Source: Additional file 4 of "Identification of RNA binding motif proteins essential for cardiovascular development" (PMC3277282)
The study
The authors identify two zebrafish orthologs of the mouse gene Rbm24, which encodes an RNA-binding protein. They lower the expression of each one in embryos with morpholino antisense oligonucleotides (MO) and examine the heart and blood vessels.

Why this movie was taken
It belongs to a set of nine movies of uninjected, rbm24a MO and rbm24b MO embryos at 48, 72 and 96 hours post fertilization (hpf). This one shows a single living rbm24b MO embryo in lateral view at 48 hpf. The text gives 8 ng of translation-blocking MO, injected into the yolk at the 1-2 cell stage; the caption itself does not state the dose. Single panel, greyscale light microscopy; no fluorescent marker is mentioned. There are no labels, clock or scale bar in the frames shown. The file has 15 frames; the caption calls it digital video (time-lapse), but the frame interval and scale are not stated. In normal zebrafish a functional two-chambered heart is visible by 48 hpf.

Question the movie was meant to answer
What are the structure and beating of the heart like at 48 hpf in an embryo injected with rbm24b MO, compared with an uninjected one?

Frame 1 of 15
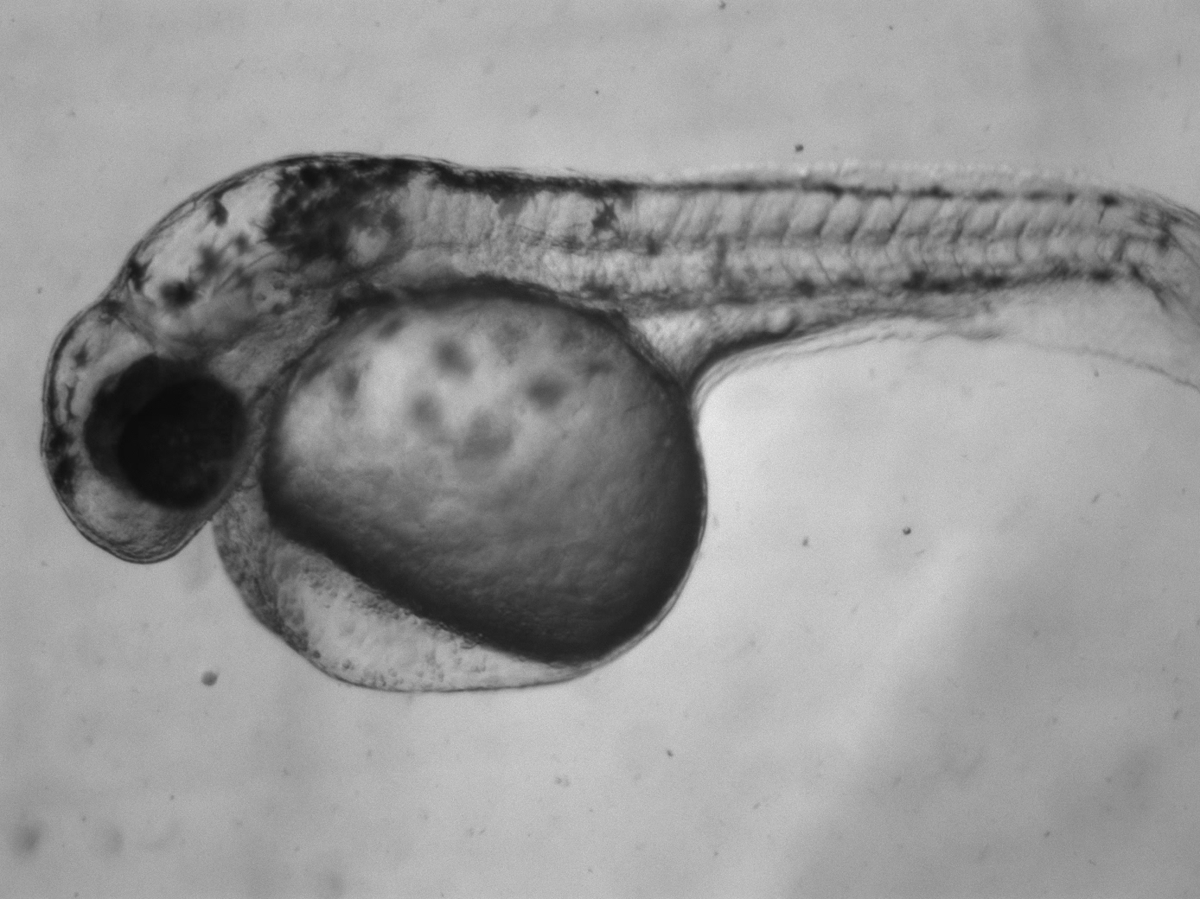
The heart of this 2-day zebrafish embryo lies in the pericardial cavity, between the underside of the head and the front of the yolk. Normally, venous blood crosses the yolk in the common cardinal veins and enters the atrium. The ventricle then pumps it to the gill arches and dorsal aorta. Contraction depends on cardiomyocytes building ordered sarcomeres. Rbm24 is an RNA-binding protein needed for sarcomere assembly and contractility in other work (PMC5359592), so blocking rbm24b translation tests whether the heart still forms and beats properly without normal amounts of it.

The body plan has developed well: the eye is pigmented, melanophores spread over the head, trunk and yolk, and the trunk muscle is divided into regular somites. Injection has therefore not caused gross general arrest. The clearest departure is ventral, where a broad, translucent sac bulges below the front of the yolk, with fine granules inside or on its wall. It probably reflects pericardial or yolk-sac oedema, as expected if weak pumping lets fluid accumulate, though a wide common cardinal vein holding slow blood cells could contribute. In the narrow gap between eye and yolk, a thin curved edge spans from one to the other and is probably the wall of a heart chamber, mostly hidden behind the eye. One frame cannot show whether it beats.

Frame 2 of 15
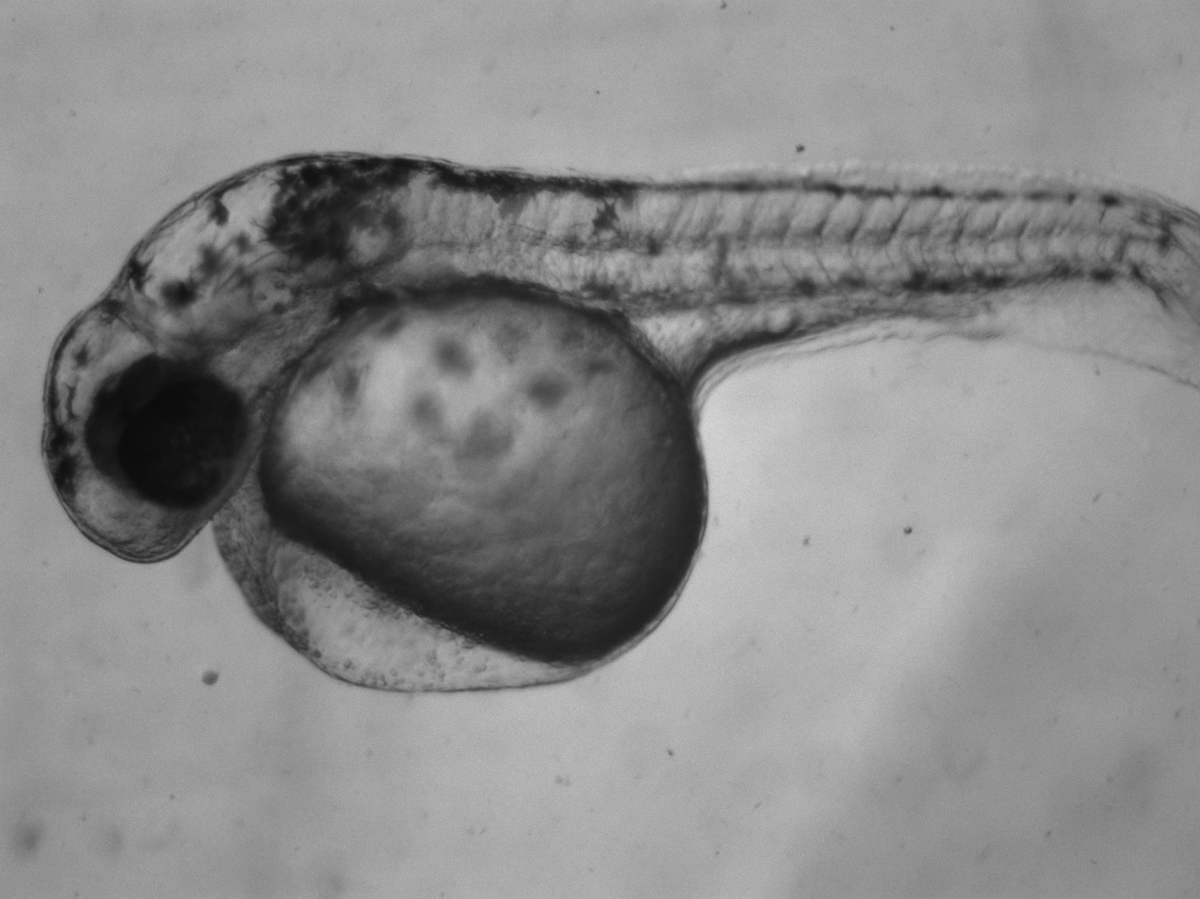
The heart has probably changed phase of its beat. The thin curved edge between eye and yolk, sharp a frame ago, has almost gone, leaving a smooth pale wedge in the same gap. Eye, yolk and somites hold still, so a moving chamber wall explains this better than a twitch. The frame is also dimmer overall, but dimming alone would not erase one edge beside others that stay sharp. Two frames cannot establish a rhythm, and the frame interval is unknown, so no rate can be given.

The granules beside the yolk, probably blood cells, stay almost exactly where they were, so venous blood is nearly at rest over this interval even though the wall has moved. Venous inflow normally comes in pulses, so this could be the quiet part of a cycle, or the blood could simply be stagnant. The sac keeps its outline, as expected of fluid that builds up over hours rather than with each beat.

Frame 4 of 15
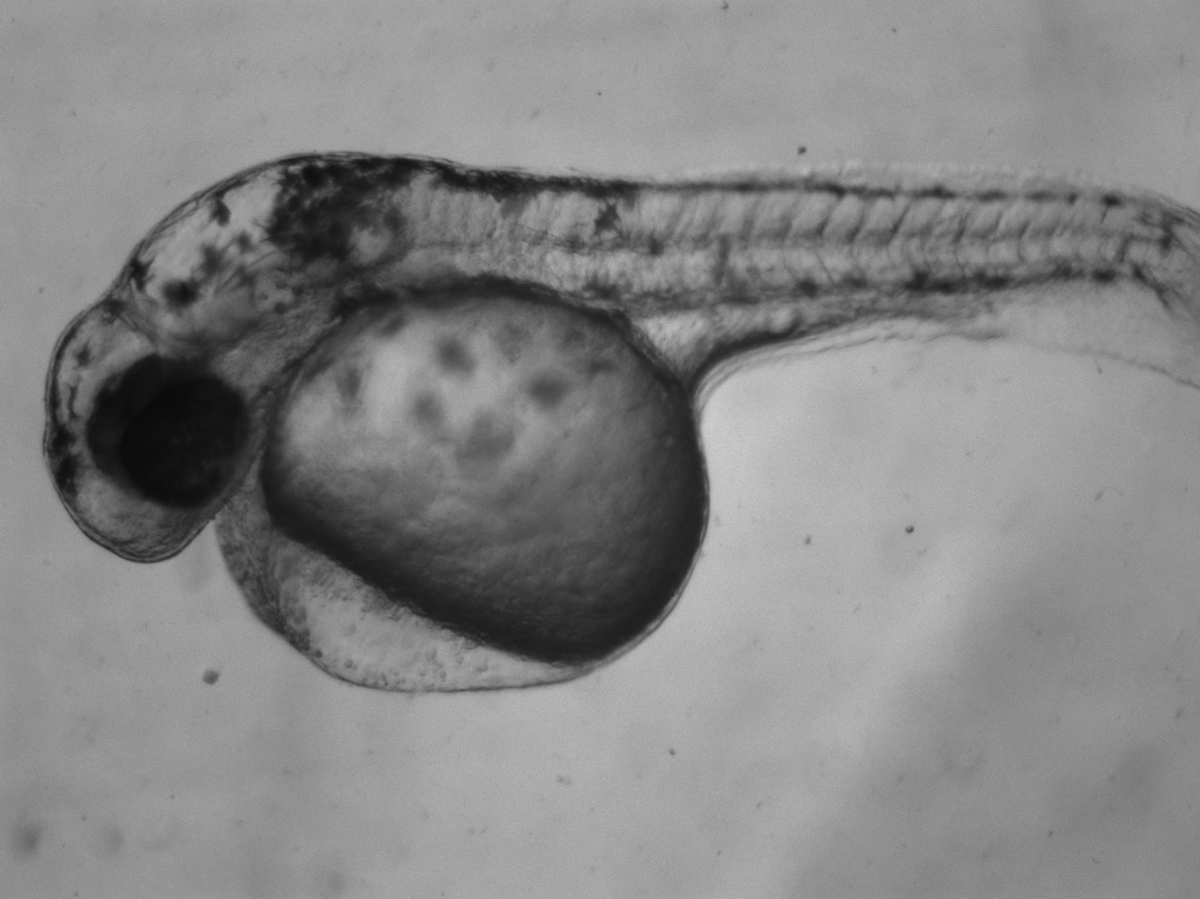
The heart is very probably beating. The curved chamber edge between eye and yolk returned in the previous frame, close to its first position, and has blurred again now, while the eye and somites change only by a slight drift shared with particles in the medium. A wall that is sharp, lost, sharp and lost in successive frames fits a chamber alternating between two phases of its cycle, and not a body movement.

The blood moves in steps. The granules along the yolk were rearranged when the edge returned, then kept nearly the same pattern into this frame, as they did over the first interval. Cells built into a wall should keep their spacing throughout, so these are probably blood cells in the inflow path, pushed or drawn along during only part of each beat. Because too few cells can be matched across the fast step, forward flow cannot be told from rocking. The chamber is mostly hidden, so neither its stroke nor any weakness from poor sarcomere assembly can be judged yet.

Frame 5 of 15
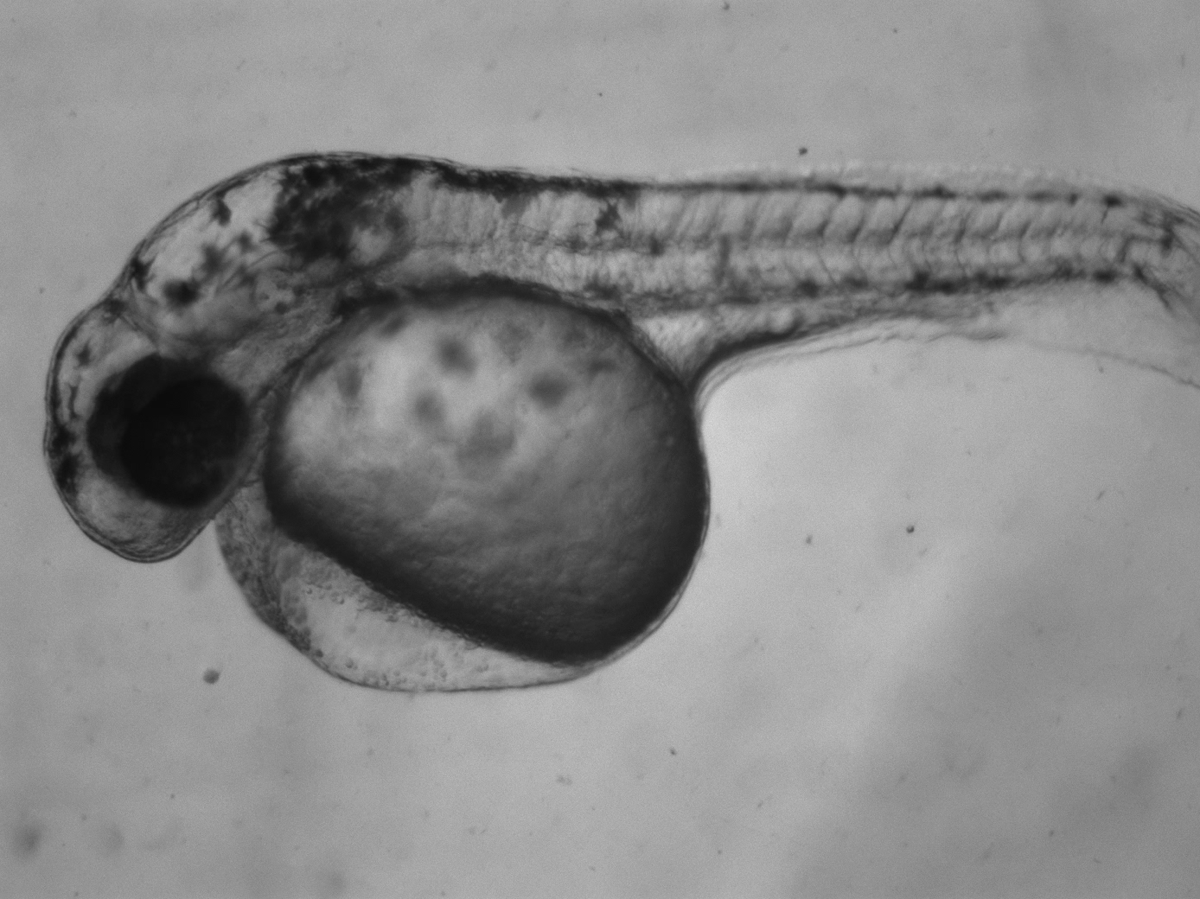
The heart chamber completes another turn of its cycle: its curved edge is sharp again between eye and yolk, a little higher in the gap than in its earlier appearances. The somites, pigment cells and yolk share only a very slight drift, so this is the chamber wall moving by itself. The edge has now been sharp in every second frame, which makes a repeating beat the simplest reading, although a faster beat caught at this sampling would look the same.

The blood cells along the yolk have rearranged again as the edge returned. They now stand out as separate round dots on the inner side of the sac and a denser band farther along the yolk, while the outer wall stays put. Movement that comes with the wall's return ties the venous blood to the heartbeat. It does not show how much blood each beat carries, so reduced pumping after rbm24b knockdown remains plausible, not demonstrated.

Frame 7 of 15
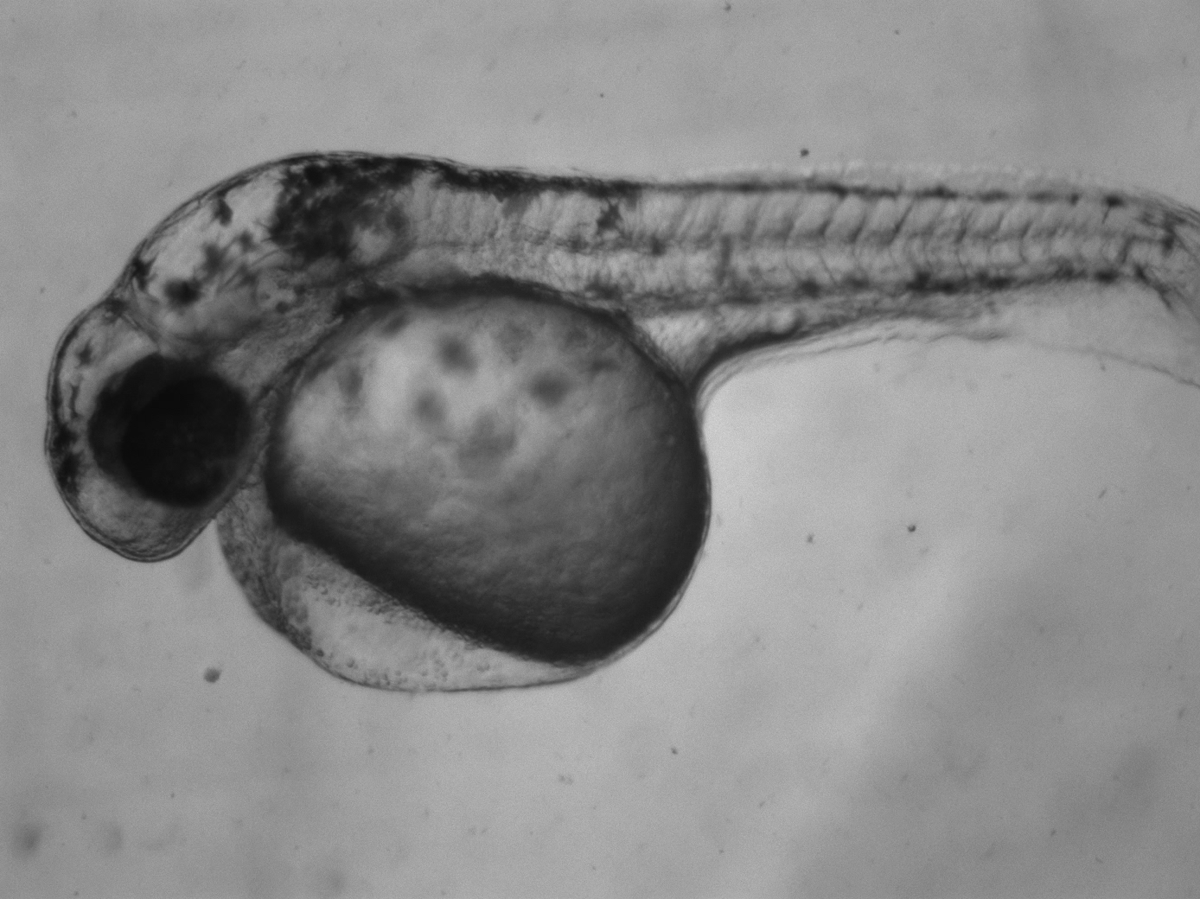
The heart keeps its alternation: the chamber edge between eye and yolk faded in the previous frame and is sharp again now, close to where it stood before. Blood keeps step with it. The cells beside the yolk held almost the same positions while the edge faded, then were rearranged as it returned, with single dots replaced by new ones and a closer band along the yolk's lower front border. Yolk melanophores keep their spacing, and the slow drift of the embryo does not follow this stop-and-go pattern, so the pulses come from the circulation itself.

Pulsed movement means the blood is not stagnant, but it does not prove net flow toward the atrium, because the fast step is too large to follow individual cells. The sac keeps its outline, giving no sign of fluid building up over this interval. A broad common cardinal vein is normal over the yolk at this age, so a wide space holding blood cells does not itself show a pumping defect after rbm24b knockdown.

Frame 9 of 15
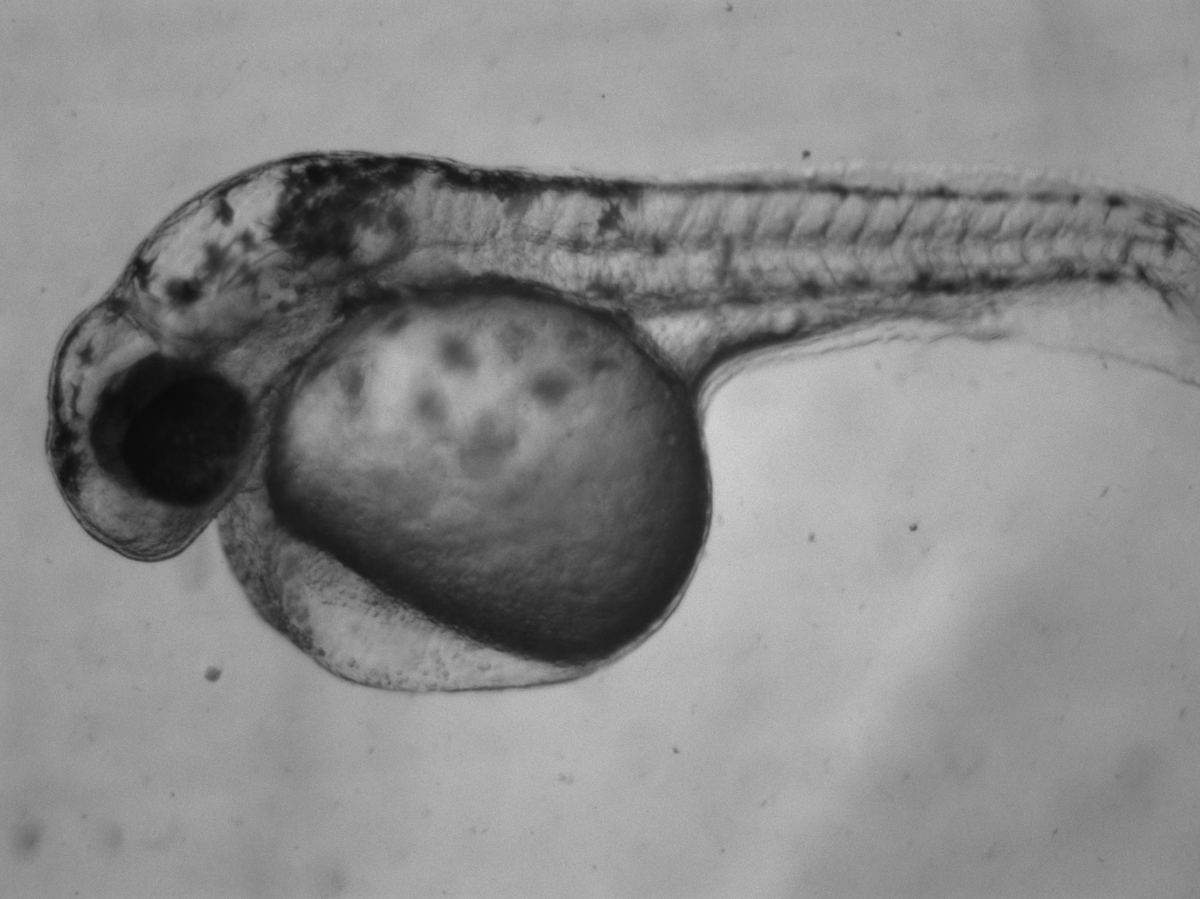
The heart chamber has swung through another cycle. Its edge was blurred in the previous frame and now crosses the whole gap between eye and yolk as a long, dark curve, the clearest and lowest it has been, with a pale interior above it. The chamber is probably near its fullest extent here, although only its lower end can be seen.

Blood cells again rested while the edge was blurred and were rearranged as it returned, forming a more even field along the yolk. Several granules near the sac's outer wall stay in place through both intervals. That contrast suggests two populations: cells carried in blood beside the yolk in pulses, and cells lodged on or built into the wall. The yolk melanophores and somites share one very slight drift, so the body is not twitching. A heartbeat therefore moves venous blood after rbm24b knockdown, but forward flow and back-and-forth rocking remain equally possible, and the strength of the beat cannot be judged here.

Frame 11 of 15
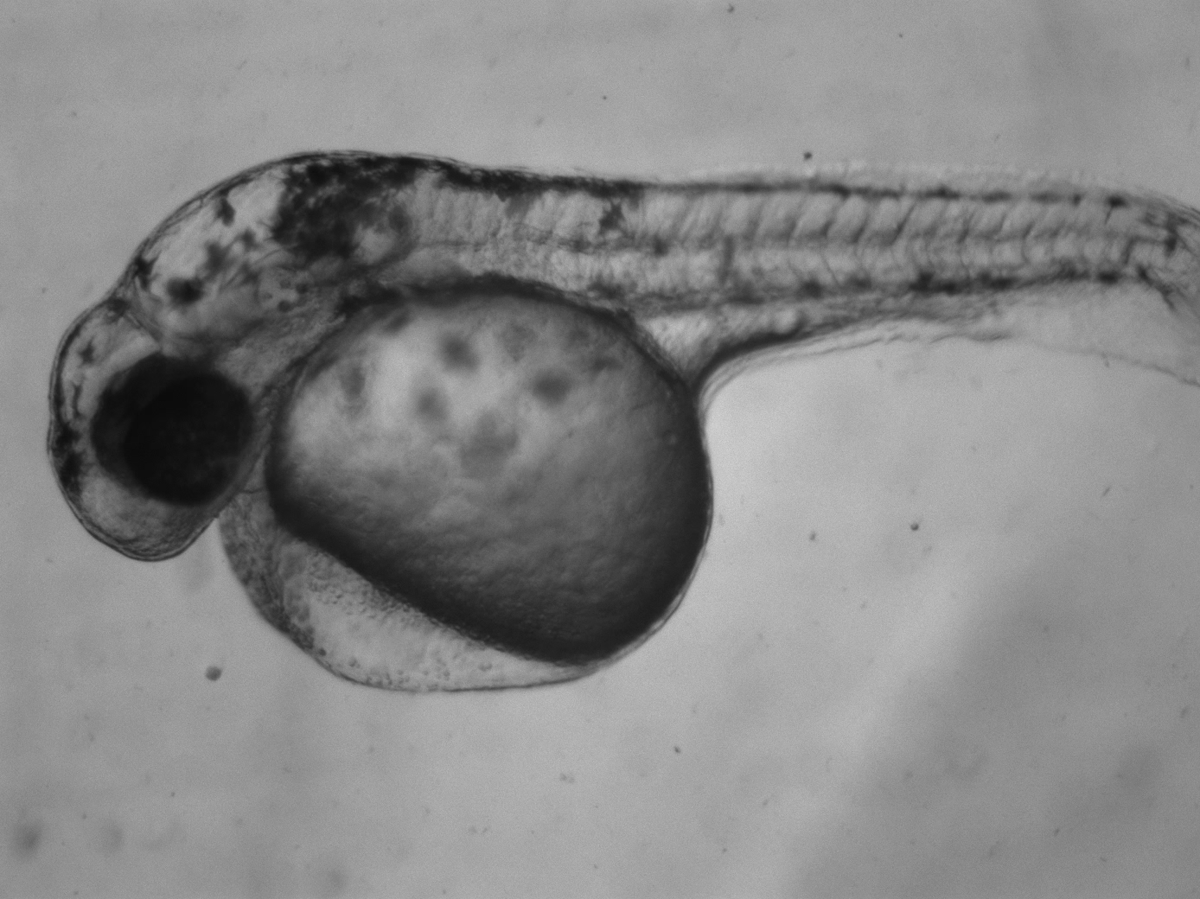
The heart chamber visibly shortens and lengthens. In the previous frame its edge had withdrawn up the gap between eye and yolk, and the pale interior above it had shrunk. Now the edge is back down and spans the full gap again. The excursion is a little under a tenth of the eye's diameter, while the eye and yolk beside it hold still apart from the slow drift. Withdrawal probably marks contraction and return marks filling, though the rest of the chamber is hidden, and it cannot be named as atrium or ventricle.

The textured tissue at the front of the sac below the eye hardly changes, so it is more likely body wall or pericardium than the beating chamber. Blood cells beside the yolk rearranged moderately in both intervals, instead of resting in one and moving in the other. This fits frames now catching a slightly different part of each beat, as happens when the beat and the frame interval do not match exactly. Some pumping clearly persists after rbm24b knockdown, with flow direction and strength unresolved.

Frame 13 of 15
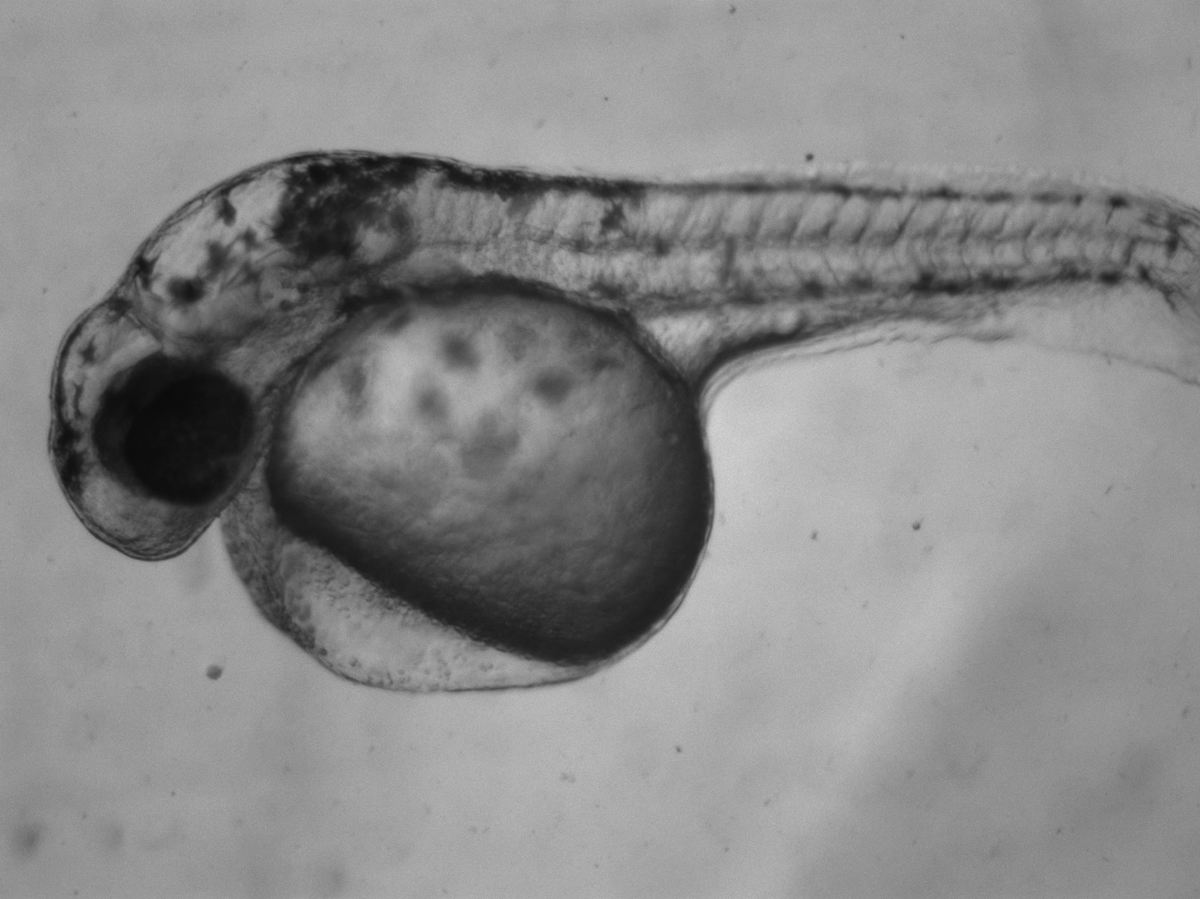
The heart chamber contracts and refills once more. Its edge had withdrawn up the gap between eye and yolk in the previous frame, leaving only a small pale interior, and now lies lower again with a larger interior above it, though less sharply outlined than before. This is the same two-position movement as in the preceding beat, so the beat looks repetitive at this sampling.

Blood answers with a pulse: the cells along the yolk were rearranged as the chamber shortened, then held nearly the same pattern into the current frame, when single dots can be matched by eye. Meanwhile the yolk melanophores keep their spacing, and the embryo shifts only slightly, along with particles in the medium. The quiet and moving intervals now pair with the chamber's positions in a clear way again, which supports a remaining heartbeat as the driving force but does not tell forward flow from rocking. The sac has not enlarged, so this interval neither shows nor excludes weaker pumping after rbm24b knockdown.

